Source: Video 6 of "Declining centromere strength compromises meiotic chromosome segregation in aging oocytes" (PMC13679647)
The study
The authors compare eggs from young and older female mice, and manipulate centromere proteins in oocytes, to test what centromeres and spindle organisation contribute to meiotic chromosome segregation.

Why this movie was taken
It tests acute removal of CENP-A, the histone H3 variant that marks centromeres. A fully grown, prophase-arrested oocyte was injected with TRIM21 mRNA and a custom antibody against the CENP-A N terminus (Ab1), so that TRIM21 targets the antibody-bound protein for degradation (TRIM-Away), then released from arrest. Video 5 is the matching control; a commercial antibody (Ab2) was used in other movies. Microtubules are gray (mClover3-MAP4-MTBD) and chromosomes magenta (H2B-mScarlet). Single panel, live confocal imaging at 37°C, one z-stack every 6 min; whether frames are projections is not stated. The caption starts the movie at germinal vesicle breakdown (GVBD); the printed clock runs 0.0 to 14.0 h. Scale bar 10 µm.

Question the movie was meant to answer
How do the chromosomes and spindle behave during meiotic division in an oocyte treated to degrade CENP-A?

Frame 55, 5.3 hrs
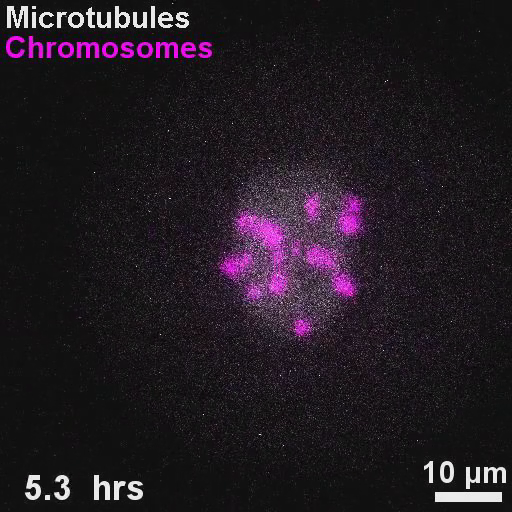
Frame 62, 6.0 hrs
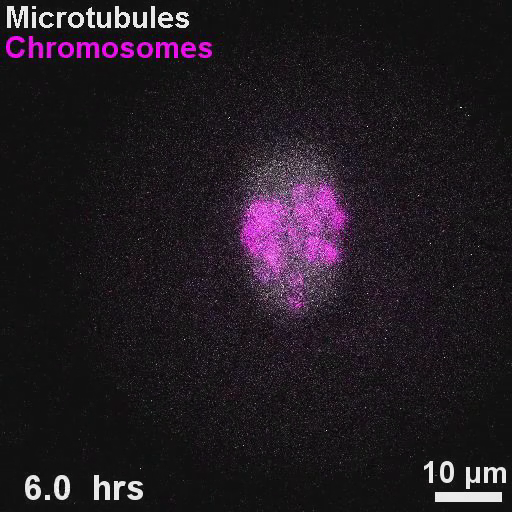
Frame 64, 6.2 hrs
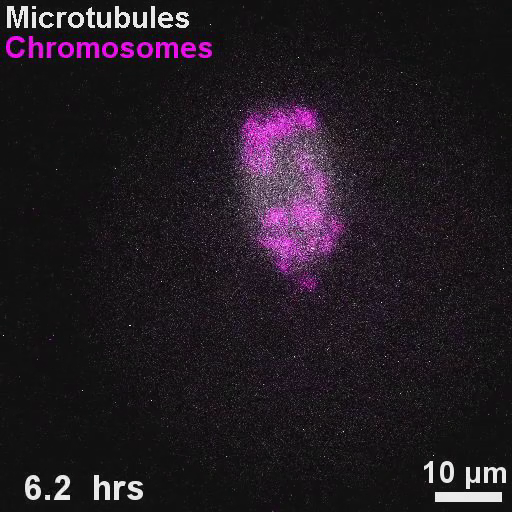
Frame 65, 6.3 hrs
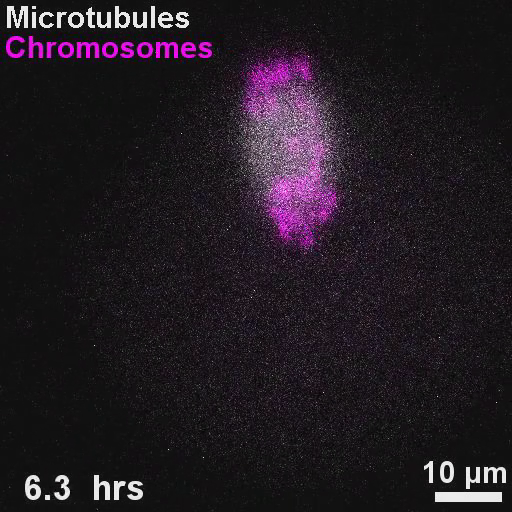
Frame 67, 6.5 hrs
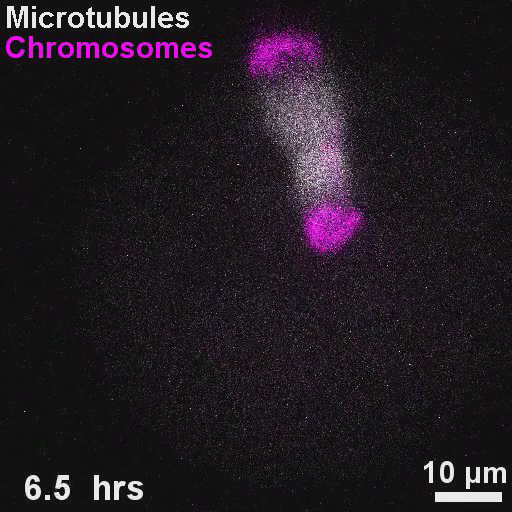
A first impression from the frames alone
Anaphase I starts within minutes of a late, untidy gathering and without a flat metaphase plate. Frames: bivalents are scattered until about 5 h, gather into a group about 15 µm deep by 6.0 h, and form two masses by 6.2 h. The notes place the matching control's anaphase at 7.6 h, after a compact plate. Known: the mouse oocyte checkpoint can tolerate some misalignment. Inference: the crowding may briefly satisfy the checkpoint, weakened kinetochores may signal too little, or cyclin loss may already be under way and cause the spindle narrowing that looks like congression. The last option reverses the usual order of cause and effect. The second-antibody oocyte divided late relative to its own control, so early timing is not a consistent effect.

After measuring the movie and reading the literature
Eggs lacking CENP-A divide before chromosomes line up
In one mouse egg treated to remove the centromere protein CENP-A, chromosomes stayed scattered for about five hours, bunched loosely over the next hour and then separated without a flat row, about an hour and a half sooner than one matching control egg; the paper already reports both the misalignment and the early division.

During the first meiotic division of a mouse oocyte, paired chromosomes normally settle into a plate well before they separate. In this oocyte, treated to degrade CENP-A, they did not. They spanned about 31 µm of spindle at 5.0 h, closed to a 16 µm group with one straggler by 6.0 h, and began to part in the next frame. Without the straggler the group is about 11-12 µm deep, still more than the 7-9 µm of two controls. Spindle length was not foreshortened and the halves separated in plane, so this is not a plate seen at an angle. The same untidy division occurs in 3 of 3 fully depleted oocytes and 0 of 2 controls.

Early division is less general. From the first microtubule haze, this oocyte took about 5.6 h and its control 7.1 h. The second-antibody oocyte only looked late because its nucleus was intact past clock 1 h; corrected, it took 7.0 h, like its control. So 1 of 2 timed pairs is early, and the acceleration rests on the paper's group data.

Does gathering cause anaphase? In 2 of 3 fully depleted oocytes the last hour holds nearly the strongest compaction of the whole recording (ranks 2 of 35 and 1 of 47 overlapping windows) and the last frame is the tightest. In the third it does not: it parts while about 30 µm deep, after an earlier, tighter phase that dispersed again. A partly depleted oocyte stayed compact for about 3 h first. Crowding is thus not required, and compaction did not bring prompt anaphase. Spindle narrowing accompanies gathering here, but not clearly in the second-antibody oocyte. Cyclin, securin and checkpoint proteins were not imaged in any movie opened, so the reader's reversed cause and effect is untested.

The paper already states the main point: scattering, misaligned chromosomes in the last frame before anaphase, and a shorter time to anaphase, which it links to impaired checkpoint signalling and quantifies for this antibody (legends and text only, as no figure image was available). Earlier work makes late congression ordinary: in normal mouse oocytes cyclin B1 destruction begins before alignment, and full congression often comes only an hour before anaphase. Slow congression meeting an unhindered anaphase clock would give what is seen; that is inference.

What remains undescribed is the gathering aligned to anaphase, 2 of 3 movies, which could be chance. Realigning the authors' scatter volumes to anaphase would settle whether it is regular, and a cyclin B1 reporter which comes first. The finding is real, ordinary and essentially in the source paper.

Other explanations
1. Crowding briefly satisfies the checkpoint and so triggers anaphase: about 8%. For: 2 of 3 full-depletion oocytes are tightest in the last frame; V4 drops from 22.3 to 15.7 µm at frames 83-84 and splits 3-4 frames later. Against: V9 splits while 28-34 µm deep (hull 410-490 µm2, frames 60-66), and its tightest recent phase, frames 50-53, was followed by renewed scattering for over an hour; V16 stays compact about 3 h first. V9 has no spindle label, so its axis is from chromosomes alone.
2. Falling CDK1 activity narrows the spindle and itself gathers the chromosomes: about 15%. For: narrowing, brightening and gathering coincide in main; end-aligned compaction ranks 2 of 35 (main) and 1 of 47 (V4). Against: V4 shows no marked narrowing (12.5-14.2 µm), V9 shows no late gathering, 0 of 2 controls compact specially in the last hour (their chromosomes are already together, so this is weak evidence), and cyclin B1 knockdown oocytes failed to reduce dispersal further.
3. Oblique plate or projection: about 3%; length is not foreshortened and separation is in plane.
4. Ordinary variation or coincidence: about 4% for untidy division (3 of 3 against 0 of 2, with group data behind it). It is a serious possibility for this cell's exact 1.5 h lead and for the 2 of 3 late gatherings.

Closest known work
PMC13679647 (source, opened): same phenotype, timing and explanation. Left over: chromosome gathering aligned to anaphase, seen in 2 of 3 full-depletion movies.
PMC6416240 (nearest other paper, opened): in normal mouse oocytes cyclin B1 destruction begins before alignment and full congression often comes only 1 h before anaphase; cyclin B1 knockdown oocytes attempt polar body extrusion about 40 min early with chromosomes still dispersed. Same: anaphase programme outrunning congression. Differs: cyclin, not the centromere, is perturbed. It largely accounts for the left-over part.
PMC9747930 (opened): TRIM21-mediated loss of DRP1, recruited by CENP-F, lowers kinetochore MAD1/MAD2 and causes premature anaphase. Differs: another protein, with cohesin lost.
PMC5058671 (Zfp207), opening of abstract only: misalignment with precocious polar body extrusion.

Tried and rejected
First segmentation included the magenta caption and gave false depths; redone with it masked. Tested: spliced frames (14), oblique plate (19), thresholds (24), and whether the last window is special (40). Rejected: that the Ab2 oocyte divides late (nucleus intact to about 1.3 h). Crowding as a general trigger failed against V9 and V16. An earlier V4 window also shows a strong fall in spread (5-frame radius ratio 0.65 ending frame 41, against 0.69 in the last window), so abrupt gathering is not unique to the end. Not done: V9's control V7, and V10 and V15 (five-movie limit).

